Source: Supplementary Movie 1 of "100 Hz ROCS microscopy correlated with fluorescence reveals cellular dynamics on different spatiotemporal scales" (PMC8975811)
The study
The authors develop rotating coherent scattering (ROCS) microscopy, a label-free method in which an oblique laser beam is swept around the sample and back-scattered light is recorded, and apply it to several kinds of cells.

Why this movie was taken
It illustrates how a ROCS image is composed. One J774 mouse macrophage is shown, with no treatment mentioned. Colour is a false-colour scale of scattered laser light (brighter = more scattering), not a fluorescent marker. Left: individual coherent image for one illumination direction. Right: incoherent superposition (intensity sum) of the images as directions are added; the printed counter runs from 1/72 to 72/72. Directions are equally spaced around 360°. Frames therefore step through illumination angle, and changes between them need not be cell movement. A normal ROCS sweep takes 10 ms, but here the 72 images were recorded individually; no clock is printed. Wavelength and exact illumination mode are not stated for this movie. Scale bar 5 µm.

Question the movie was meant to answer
How does the image from a single illumination direction compare with the sum as more directions are added?

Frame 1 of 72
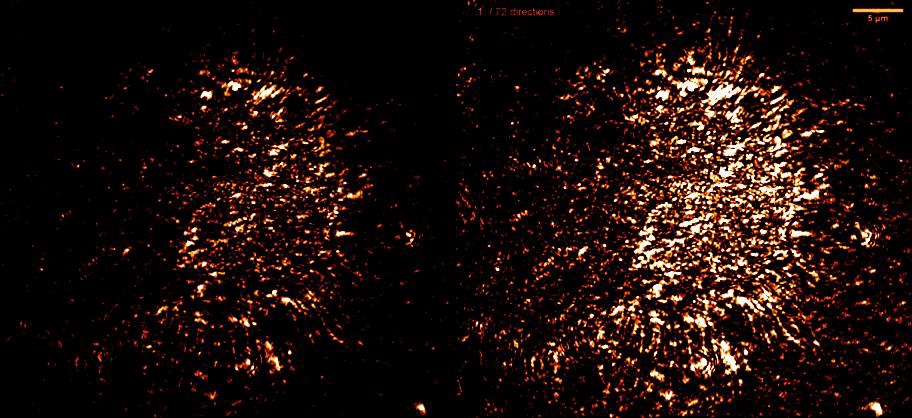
A J774 macrophage, a mouse phagocyte line that grips its substrate and surveys its surroundings, lies spread out, with the part lit in this view covering roughly 23 by 33 µm. In such cells an actin cortex beneath the membrane drives ruffles, filopodia and phagocytic cups, while the cytoplasm carries endosomes, lysosomes, mitochondria and granules. Nothing is labelled: membrane, actin bundles and organelles appear only where their refractive index differs from their surroundings and sends laser light back, so no one molecule can be assigned to a bright spot.

The cell is attached and well spread, with dense scattering through its body and short streaks fanning outward along its margin. The streaks probably include filopodia, ruffle edges or retraction fibres anchoring the periphery, although interference at a cell edge can look similar. The larger bright patches near one end could be folded membrane, adhesions or clustered vesicles.

Only one direction has been recorded, so both panels hold the same view, scaled brighter in the sum. Waves from neighbouring structures interfere, breaking continuous membrane and filaments into grains; a dark gap need not be empty cytoplasm. Adding directions will test which structures persist. Motility cannot be judged yet.

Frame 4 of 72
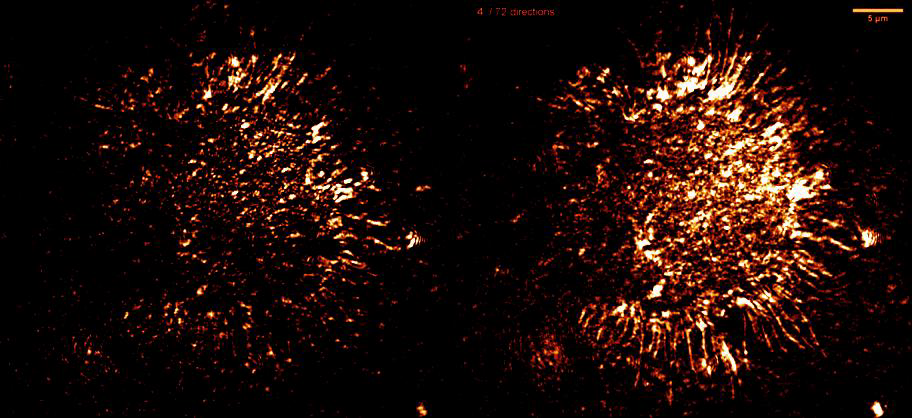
The macrophage carries a fringe of thin, radial processes, which now stand out as continuous lines, the clearest between 6 and 7 µm long, once four directions are summed. Their persistence while individual views break them into different fragments strengthens the earlier reading of filopodia or retraction fibres over an interference pattern. In other macrophages, filopodia are stiffened by bundled actin and probe for particles and footholds, whereas retraction fibres are membrane tethers left at adhesions; a still shape cannot separate the two.

In the cell body, the grains rearrange from one direction to the next and soften in the sum, so few can be taken as single vesicles or granules. A bright patch recurs from the second direction on, on the flank facing a compact bright object beyond the fringe; the patch is probably a ruffle, fold or thick adhesion site that scatters strongly at these angles. The object itself is probably not a particle the cell could catch: in the authors' separate 100 Hz recording of what appears to be this same cell it is absent, as expected of a fixed background feature that was removed there.

The four directions span only 15°, so the dimmer opposite flank may be poorly lit rather than thin. Nothing here demonstrates that the cell moved.

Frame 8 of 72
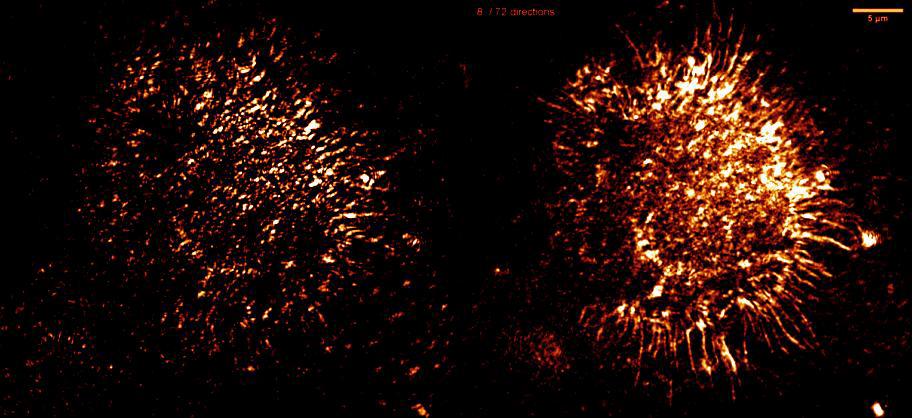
The macrophage holds the same spread shape and radial fringe, with no extension or retraction that can be separated from the change in illumination. With eight directions summed, spanning 35°, many processes along the margin keep their positions and read as finer, more continuous lines, further support for real membrane projections. Actin bundles probably stiffen at least some of them, but retraction fibres remain possible.

The bright flank patch nearest the object beyond the fringe has weakened and partly resolved into streaks, while scattering farther along that flank has gained. It is therefore less likely to be one compact organelle or adhesion, and more likely several closely packed folds or process bases, each scattering best at particular angles.

One process ends close to that outlying object, but this is probably chance overlap with a background feature rather than contact with a particle; neither capture nor pulling is shown. The opposite flank still looks sparse in the sum, although single views show grains there, so the cell probably continues across it.

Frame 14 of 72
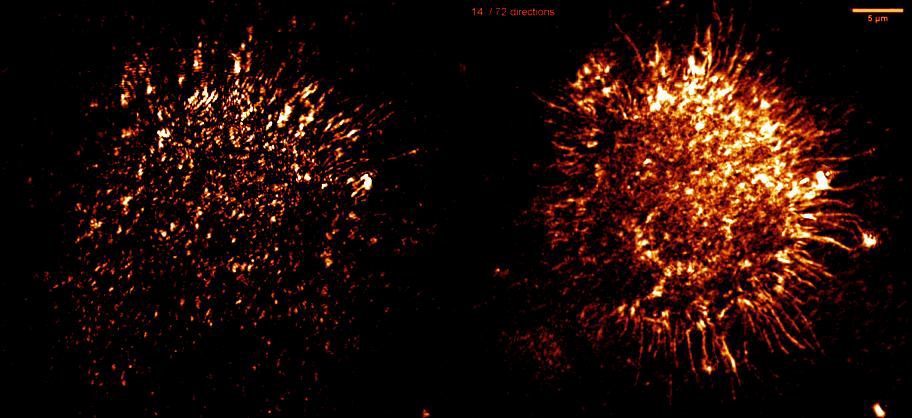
The macrophage shows no resolvable shape change, but more of its surface becomes readable as the sum reaches 14 directions, spanning 65°. The flank that looked sparse now carries fine scattering and short radial processes out to its edge, supporting the earlier view that the cell continues there and had been poorly lit. The strongest single-view signal shifts from one sector of processes to the next around the margin, so their brightness probably reports their orientation to the beam rather than any change in actin.

One compact spot at the margin, roughly 7 µm from the object beyond the fringe, stays bright through nearly every recent direction. It looks like a dense vesicle or tight membrane fold, but in the authors' separate recording of what appears to be this same cell its place is a dark hole with processes passing on either side. A background feature subtracted there, such as dust or a reflection, is therefore more likely than part of the macrophage. An arc of bright patches within the body, inside the fringe, also persists; it may mark where the thicker body meets the thin periphery, although the nuclear edge or clustered organelles are possible.

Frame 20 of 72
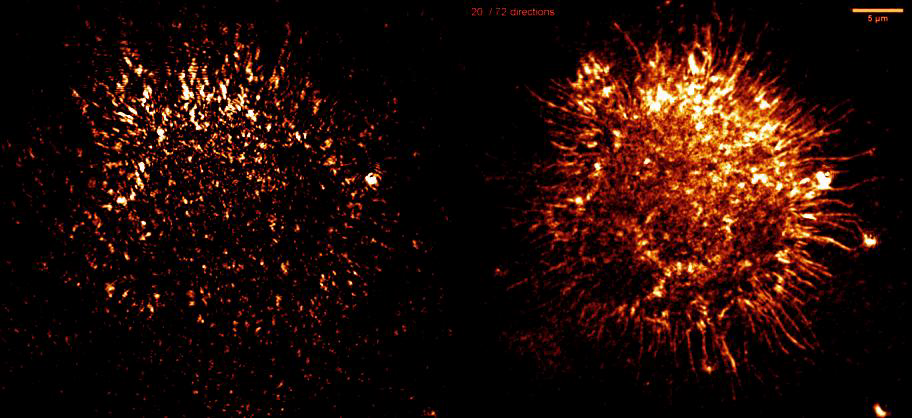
The macrophage shows no resolvable extension or retraction, but its fringe now reads as nearly continuous around the margin. With 20 directions spanning 95°, the formerly sparse flank has gained many separate radial processes, confirming it was under-lit. The cell therefore has no obvious single leading or trailing edge. An all-round fringe fits filopodia sampling every side, but a cell that had shrunk inward could leave retraction fibres all round too.

The compact marginal spot stays bright in every new direction but slides about 0.5 µm along a smooth curve as the beam turns. No process beside it moves with it, so it probably lies out of focus, in keeping with a background feature rather than a dense object in the cell. The arc within the body is less secure: its segments recur in only some single views, and the sum retains earlier signal, so its persistence was partly cumulative.

A cluster of bright patches at the margin nearest the newly lit flank is probably folded or ruffled membrane. Fine stripes cross it in single views but fade in the sum, so they are probably interference, not periodic actin.

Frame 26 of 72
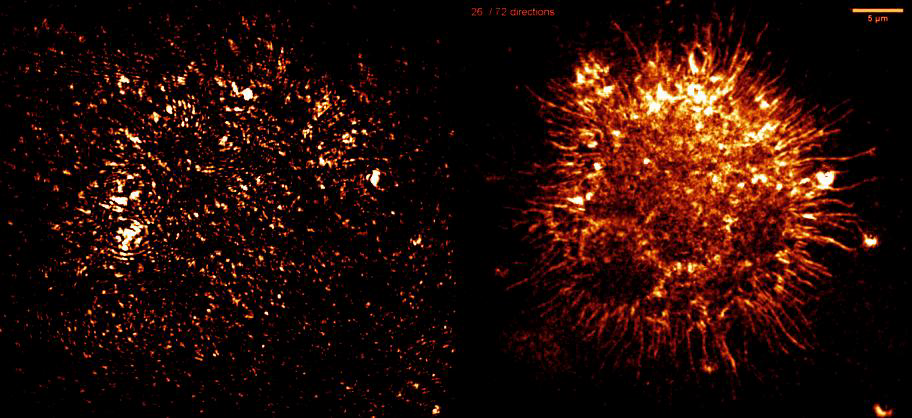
The macrophage holds its shape and radial fringe, with no extension or retraction as the sum reaches 26 directions, spanning 125°. The processes gain little further continuity, so most of the fringe resolvable in this plane is probably already visible.

New information comes from strong scatterers at the process bases. On the flank opposite the compact marginal spot, bright patches develop concentric rings in single views, but the rings barely survive summing. They are therefore probably interference around a strongly scattering or out-of-focus structure, perhaps a raised fold or large vesicle, rather than a ring-shaped organelle or phagocytic cup. A compact patch just inside the fringe, on another flank, also stays bright over the last four directions, but it creeps a few tenths of a micrometre with the beam as the marginal spot does. It is therefore not safe to read as an adhesion site or dense vesicle; the authors' separate recording of the same cell has a dark hole there, pointing again to background.

A dim rounded area beside the ringed patches could be weakly scattering cytoplasm, a vacuole or thin cell; later directions may still fill it.

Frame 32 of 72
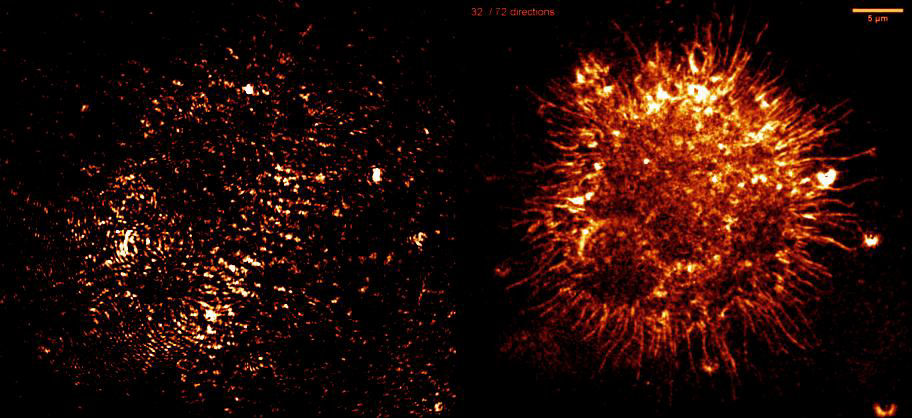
The macrophage still shows no extension or retraction, and its fringe keeps the same processes as the sum reaches 32 directions, spanning 155°. The dim rounded area, about 6 µm wide, has partly filled with fine grain, from about 0.4 to 0.65 of the body's brightness, and gained a bright curved border on its outer side. It was probably partly under-lit, but the single views there are full of fringes, so light from the neighbouring strong scatterer could supply some of the grain. The same area stays much dimmer than the body in the authors' separate recording of this cell, so it probably scatters weakly, as a vacuole, smooth cytoplasm or membrane lifted from the glass would. The border could be a membrane fold or the edge of such a structure, but it is still one-sided.

The compact marginal spot now sums to a two-lobed shape, having slid about another 0.6 µm with the beam, and a separate object well outside the cell has spread into a U. Both probably lie out of focus, so their apparent position shifts with the beam; the lobes are not two vesicles.

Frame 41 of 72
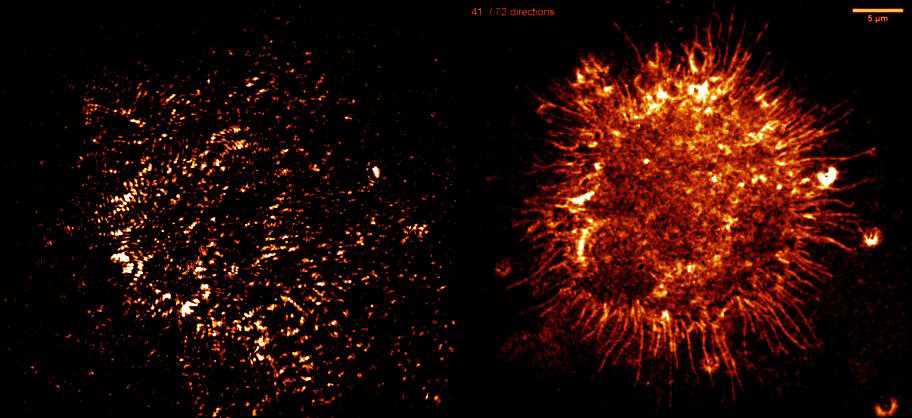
The macrophage again shows no extension or retraction; the same processes ring it as the sum reaches 41 directions, spanning 200°. The newest views light the cell from the side opposite the first few, and they add little to the fringe, so its all-round arrangement is unlikely to be a product of one-sided lighting.

The cell body now scatters more evenly, as expected of crowded small organelles and a rough cortex whose grain averages out. The dim rounded area keeps gaining fine grain and a faint curved outline continues from its bright outer border, so a rounded structure, perhaps a vacuole, a bulge or part of the nucleus, is more plausible. However, its border is still uneven and circular fringes recur nearby.

The marginal spot's lobes are closing toward a ring, while the U outside the cell lengthens along one arm. Both fit out-of-focus objects displaced as the beam turns, not vesicles fusing or swelling.

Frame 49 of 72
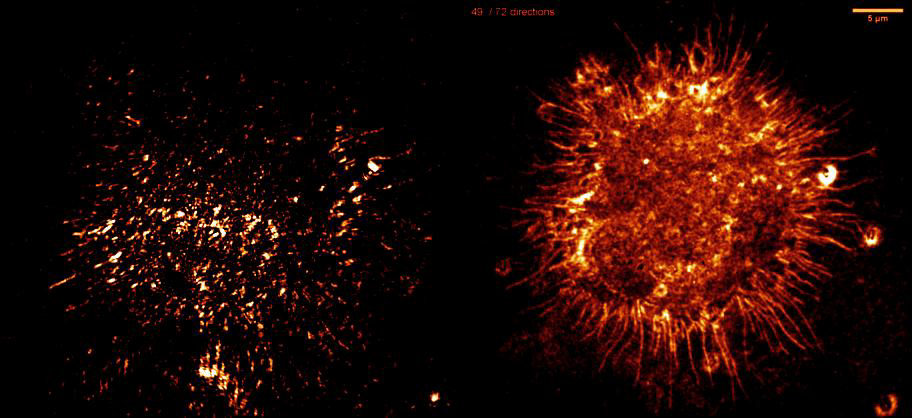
The macrophage still shows no extension or retraction; its outline and fringe match the earlier sum as the total reaches 49 directions, spanning 240°. In the newest view, roughly radial processes stand bright on two opposite flanks at once. This again fits orientation to the beam setting their signal, since nothing suggests actin assembling simultaneously on both sides.

The dim rounded area has filled further, to nearly nine-tenths of the body's brightness, leaving mainly a dark patch of about 3 µm near the fringe, which is dark in the latest single view too. The filling would fit granular cytoplasm or rough cortex, perhaps over a bulge or the nucleus, but stray fringes and background are included in it, so a vacuole or lifted membrane beneath is not excluded. Its outer border is still about twice as bright as the body, as a real fold or dense process base would be.

The marginal spot is closer to a complete ring, and a smaller spot at the base of the fringe now also looks ring-like. Unlike the marginal spot, the smaller one does not circle with the beam and is also present in the authors' separate recording of this cell, so a vesicle or small membrane loop is plausible.

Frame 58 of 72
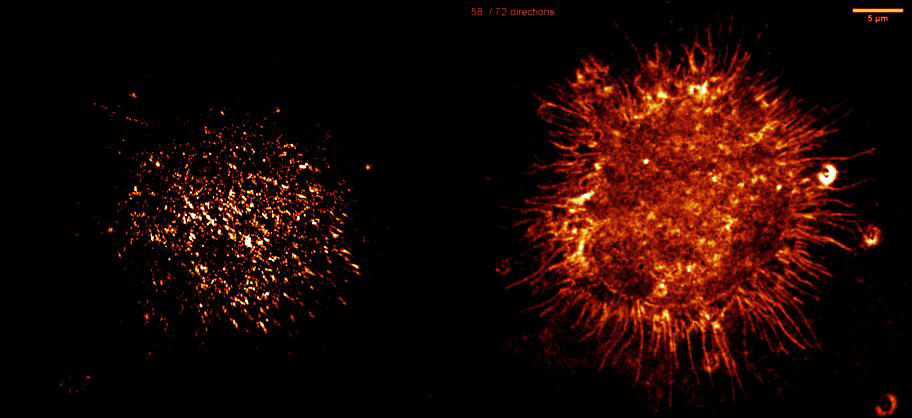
The macrophage shows no extension or retraction; its outline and fringe match the earlier sum as the total reaches 58 directions, spanning 285°. The latest single views are dominated by fine grain from the cell body, while the processes almost vanish from them. The cell has not withdrawn its filopodia: the marginal spot and the object well outside the cell dim over the same views, so less light probably reaches the periphery.

The body has gained on the fringe in the sum, but mainly because the fringe's averaged signal fell by nearly a fifth while the body's hardly changed. This is what adding views with a dark periphery would do, and it says nothing about organelles or cortex becoming denser. Bright clumps near the body's centre change place between views without building matching spots, so they are probably interference, not moving vesicles. The small dark patch near the fringe persists, leaving a small vacuole or a weakly scattering area possible.

Beyond the fringe, a patch shifts about 14 µm around the cell while fading, leaving only haze in the sum. This fits an out-of-focus reflection, not a migrating fragment.

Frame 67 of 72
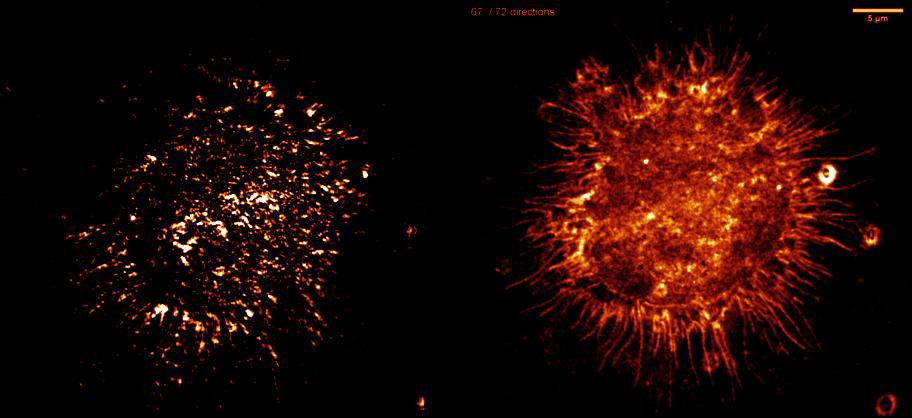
The macrophage still shows no extension or retraction; its outline and fringe match the earlier sum as the total reaches 67 directions, spanning 330°. Radial processes have returned to the single views on several flanks, in their earlier places, along with the marginal spot and the object well outside the cell. This confirms that the processes persisted and were only poorly lit.

A chain of bright patches near the body's centre shifts and bends into an arc over these views. One patch lasts long enough to add a spot to the sum, and nearby scattering strengthens into a diffuse oblique band. This qualifies the earlier reading that all the central clumps were interference: some probably come from a real curved surface, perhaps a membrane ridge, the nuclear edge or packed organelles, each part scattering back at only a few angles. Its changing shape does not show cytoplasmic flow.

The two outlying objects are now nearly complete rings, further support for defocus. The small dark patch near the fringe remains unfilled.

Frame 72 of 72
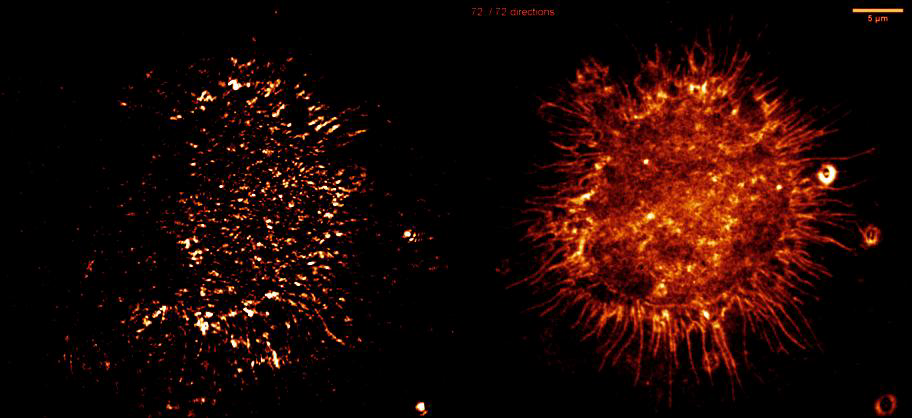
The macrophage ends the sweep with its shape and fringe unchanged. The summed image barely alters over the last five directions, which bring the span to 355°, so the radial processes, the longest of them traceable for 8 to 10 µm, do not depend on lighting from one side. Such an all-round fringe would help anchor a macrophage or let it probe for particles, but neither role is shown. Similar processes on J774 cells have been called adherent filopodia (PMC4964612), yet their shape alone does not exclude retraction fibres.

Along one flank, processes reappear in successive single views as beaded lines rooted in a row of bright patches. The patches sit where the body meets the fringe and are probably membrane folds, adhesions or actin-rich process bases. The central chain fades within about three directions, supporting angle-dependent scattering rather than organelle transport.

The small dark patch stays dark in the full sum, so under-lighting is now unlikely. A small vacuole, smooth cytoplasm or membrane outside the focal plane could explain it.

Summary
A J774 macrophage grips its substrate and samples its surroundings with thin membrane processes, which in other macrophages are actin-filled filopodia or retraction fibres left at adhesions; earlier ROCS work on J774 cells calls them adherent filopodia (PMC4964612). Here the cell stayed spread, with no resolvable extension, retraction or particle capture. No clock is printed, so events can be placed only by direction number.

At direction 1, membrane and organelles appeared as disconnected grains. By 14 (65°), processes read as continuous lines on the better-lit flanks; by 20–32 (95–155°), they ringed the whole cell, arguing against one obvious leading edge. By 49 (240°), a dim rounded area beside the fringe had largely filled, partly with stray fringes and background. Between 49 and 72, the fringe lost about a third of its averaged signal while the body hardly changed, because the late views lit the periphery poorly; the processes kept their places. The single view at 72 resembles that at 1, though somewhat less than neighbouring views usually resemble each other, so slight rearrangement inside the body is possible. Most changes therefore report illumination, not physiology.

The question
A single direction shows only those membranes and organelles that scatter toward the detector at that angle, broken up by interference; summing directions recovers continuous processes and an evenly textured body. The movie answers this clearly in qualitative terms. Frame 1 shows fragments, 14 a partial and lopsided fringe, 32 a nearly complete fringe, and 49 and 72 mainly a more even body and closing rings around outlying objects. The single view at 72 remains grainy beside its sum, so the gain comes from summing. Most of the fringe is readable by about half a turn. Resolution was not measured. Out-of-focus objects become rings rather than sharper points: the marginal spot circles by about 1 µm as the beam turns.

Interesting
1. Processes, the longest 8 to 10 µm, surround the cell without obvious polarity. They could be adherent filopodia or retraction fibres from earlier shrinkage; the fringe is near certain, its identity open. In the authors' separate 100 Hz recording of what appears to be this same cell, the fringe stays nearly unchanged for 6 s while the body's pattern alters more, so the processes are probably fixed to the glass under a restless cortex. Time-lapse with a membrane label and LifeAct could separate growing, actin-rich tips from static tethers.

2. The bright rings at the margin and beyond it, including one that a process seems to touch, are probably not particles or vesicles. They circle with the beam, and in the other recording they are missing or replaced by dark holes, as when fixed background is subtracted. I am fairly confident; imaging an empty field, or moving the stage, would settle it.

3. Within the body, one small bright spot stays compact and in place in the sum from 14 to 72, while a patch about 3 µm wide near the fringe stays dark. The dark patch belongs to a wider rounded area that is also dim in the other recording, so it is probably real; a vacuole or membrane lifted from the glass would explain it, and a dense granule the spot, but these are guesses. Lysosomal and fluid-phase dyes, with focal stacks, could test them.

